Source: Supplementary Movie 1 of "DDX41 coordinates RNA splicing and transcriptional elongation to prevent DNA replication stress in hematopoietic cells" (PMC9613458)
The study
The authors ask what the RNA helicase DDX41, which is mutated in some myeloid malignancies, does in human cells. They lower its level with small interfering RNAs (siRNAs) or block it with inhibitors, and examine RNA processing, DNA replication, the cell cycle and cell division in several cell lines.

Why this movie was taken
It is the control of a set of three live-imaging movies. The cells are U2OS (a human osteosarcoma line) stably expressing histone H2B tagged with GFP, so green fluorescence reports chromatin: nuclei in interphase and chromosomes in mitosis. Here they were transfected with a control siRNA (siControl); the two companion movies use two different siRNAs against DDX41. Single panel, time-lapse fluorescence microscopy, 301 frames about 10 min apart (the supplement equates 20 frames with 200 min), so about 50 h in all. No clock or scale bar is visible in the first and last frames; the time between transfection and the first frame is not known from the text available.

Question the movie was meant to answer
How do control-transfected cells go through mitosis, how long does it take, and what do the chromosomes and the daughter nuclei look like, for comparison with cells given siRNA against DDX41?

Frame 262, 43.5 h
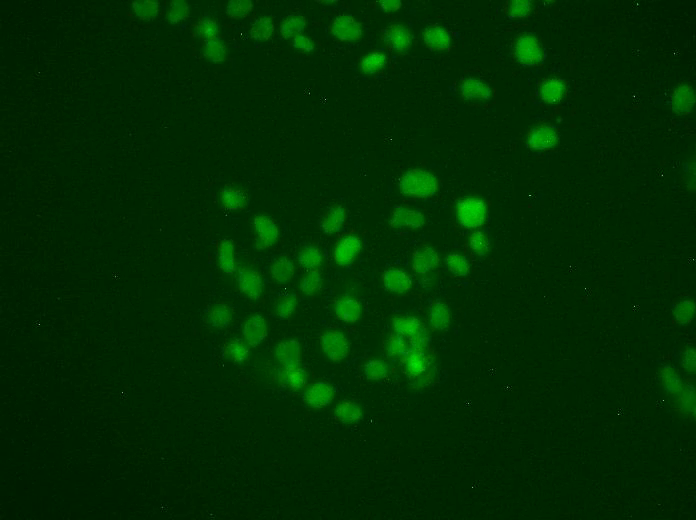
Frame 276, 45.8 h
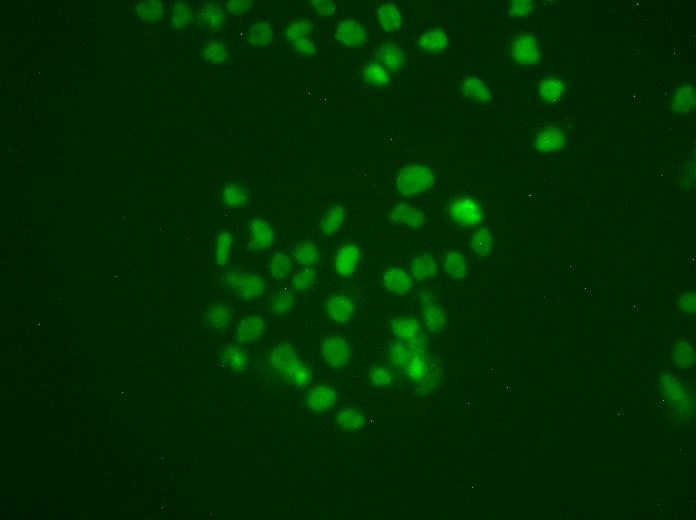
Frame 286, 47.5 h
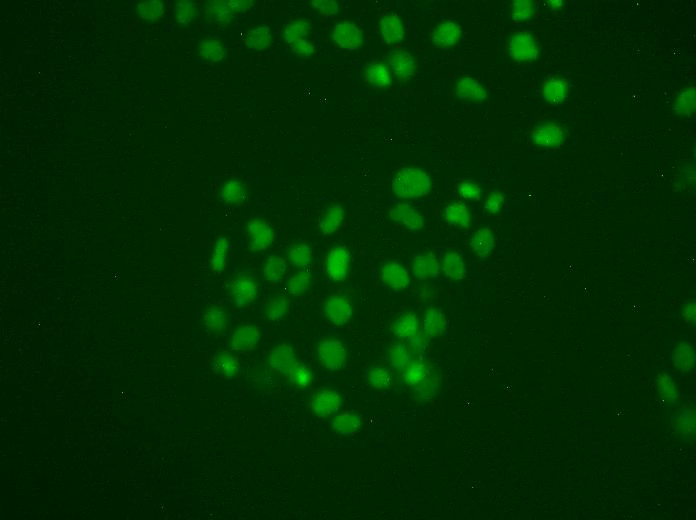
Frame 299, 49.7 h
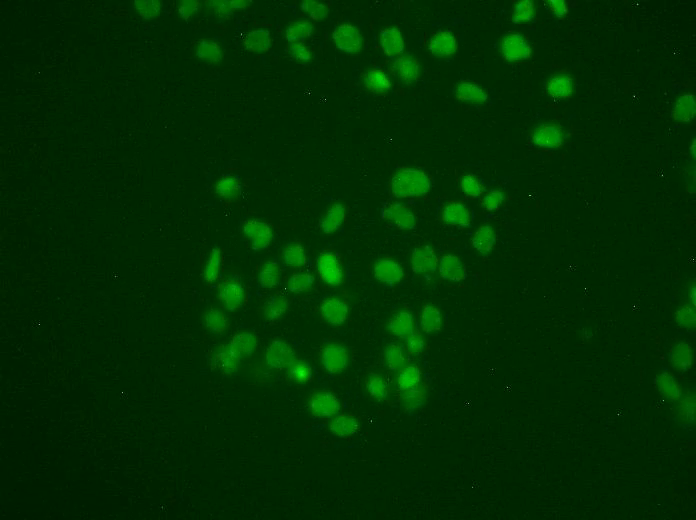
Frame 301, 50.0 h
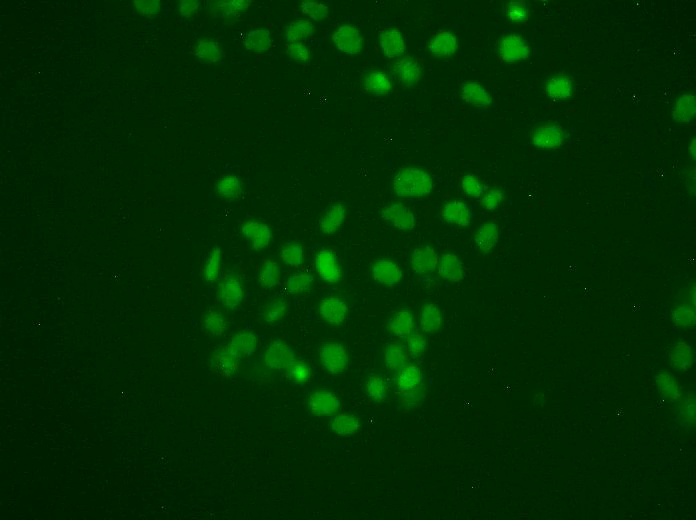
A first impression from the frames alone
Probable tripolar mitosis in a control cell after at least 46 h without division. The chromatin forms a three-armed figure at 46.2-46.3 h and three separate masses by 46.7 h. One is larger, and all stay apart to the end. The notes report that total H2B-GFP about doubled beforehand, to about 1.5 times that of the neighbour that divided normally. Segregation still came within about an hour of visible condensation, as expected if the checkpoint senses attachment and not pole number. Extra centrosomes or excess DNA built up in a long interphase could be the cause, but inherited extra centrosomes would look the same in H2B. Because this is a control, such divisions in the DDX41 knockdown movies cannot automatically be assigned to the knockdown.

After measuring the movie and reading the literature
One control cell split its chromosomes three ways
In the control movie, 1 of about 22 scored divisions separated the chromosomes into three unequal groups instead of two, in a cell that had not divided for about 46 hours; this is a known kind of spontaneous error, and its cause here is untested.

The cause cannot be tested here: there is no centrosome, spindle or DNA-content marker and only one event. What can be tested is whether the event happened, and it did, in 1 of about 22 control divisions scored by eye.

A bright nucleus at the right edge of the colony condenses at frames 276-277, forms a wedge and then a three-armed plate (277-280), and at 281 parts into three masses that decondense as separate nuclei to the last frame. Total H2B signal is conserved, with shares of about 44, 33 and 23%, and the one close neighbour stays visible beside it. An overlapping cell is therefore excluded. The two smaller masses drift together with faint chromatin between them, but do not rejoin. The largest mass is notched and was sometimes cut in two by the segmentation, so a merged fourth pole remains possible.

The history holds. Tracked back to frame 1, the nucleus does not divide before 46.7 h. Its H2B signal rose 2.4-fold and ended about 1.7 times that of the neighbour. A non-dividing nucleus stayed flat, so the rise is not the lamp.

The causal suggestions are weaker. The neighbour also waited about 42 h and divided in two. Another, almost equally bright nucleus divided in two as well. Neither a long interphase nor high H2B is enough, and fluorescent histone is not a DNA measure. Inherited extra centrosomes or ploidy fit as well or better. The compact stage lasted about 40 min, twice the neighbour's but similar to the bright bipolar cell's. What the checkpoint sensed cannot be read from H2B; published work in other lines reports longer multipolar metaphases and checkpoint slippage.

One in 22 has a 95% interval of 0.1 to 23%, compatible with published spontaneous rates of about 1-2%.

Neither of the 2 knockdown movies showed an equally clean, quick three-way separation in my search. One siDDX41#1 cell held a triangular plate without separating, and siDDX41#2 cells near the paper's probable boxed example show lobed, fragmenting chromatin. This speaks against a broad caution: the control event shows that three-way segregation can occur without knockdown, not that the prolonged or fragmenting mitoses do.

The paper does not report this event. Its siControl panels show another part of the colony and stop earlier, and its tripolar example is from knockdown. Imaging began 48 h after transfection, so the event is near 95 h. Spontaneous multipolar division in transformed cells is well described. This is one well-documented instance of a known kind.

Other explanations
1. Two chromatin sets plus an overlapping neighbour: about 2%. Against: no fourth nucleus enters, the neighbour is seen beside the event, the total is conserved.
2. Bipolar division with one set later split or lagging: about 3%. For: none in the images. Against: a three-armed plate precedes separation and all three masses appear in the same frame, 281.
3. Tetrapolar division with two poles merged, as a variant: about 10%. For: the largest mass has 44% of the signal and a notch, and the watershed sometimes cut it. Against: it appears as one mass at 281. Untestable without a pole marker.
4. Delayed toxicity of control transfection or imaging light, as a contributor: about 10%. For: the movie starts 48 h after transfection; another control cell stayed condensed from about frame 174 to 229. Against: about 21 other divisions were bipolar. Needs an untransfected movie.
5. Fragmentation in cell death: about 1%. Against: the masses decondense into smooth interphase-like nuclei.

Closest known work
Nearest: PMC2289843 (opened in passages): time-lapse of H2B/GFP multipolar mitoses in HEK293 and fixed-cell analysis of WiT49, SW480 and HEK293; unequal DNA distribution, prolonged multipolar metaphase-to-anaphase time, checkpoint slippage proposed; about 1% multipolar mitoses in HEK293. Same: unequal tripolar segregation in H2B-GFP without a drug. Differs: cell lines, markers, no 46 h history.
PMC13325660 (opened in passages): spontaneous, mostly tripolar mitosis at about 1-2% in MCF10A, often viable; multipolar mitoses are often preceded by cytokinesis failure. Same: spontaneous tripolar live. Differs: MCF10A, large numbers.
PMC2719800 (opened in passages): multipolar prometaphases frequent in CIN colorectal lines, multipolar anaphases rare; 40-67% of cells with multipolar segregation failed cytokinesis. Differs: lines and method.
PMC10413984 (opened in passages): review; tripolar outcome after genome doubling, two centrosomes clustered at one pole.
PMC10541884 and PMC6687892 (abstract openings only): mild replication stress causes premature centriole disengagement and transient multipolar spindles.
Left as new: only this instance in one U2OS control cell, with its tracked 46 h history and H2B course.

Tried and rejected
A second suspected tripolar control division at about 38.5-39.5 h (upper edge) was a bipolar division beside an out-of-focus nucleus.
Half-peak tracking merged the target with its touching neighbour and lost it at frame 14; replaced by watershed tracking, which ran to frame 1.
The first watershed script returned no output and the first mitosis detector was too strict; both were redone.
Overlap, lamp drift and repeated frames were rejected.
Long interphase or high H2B as a sufficient cause was rejected by the two bipolar comparators.
A frequency comparison with the knockdown movies was not made: many nuclei are out of focus or lobed, and those files have 601 frames, so their time base is uncertain.

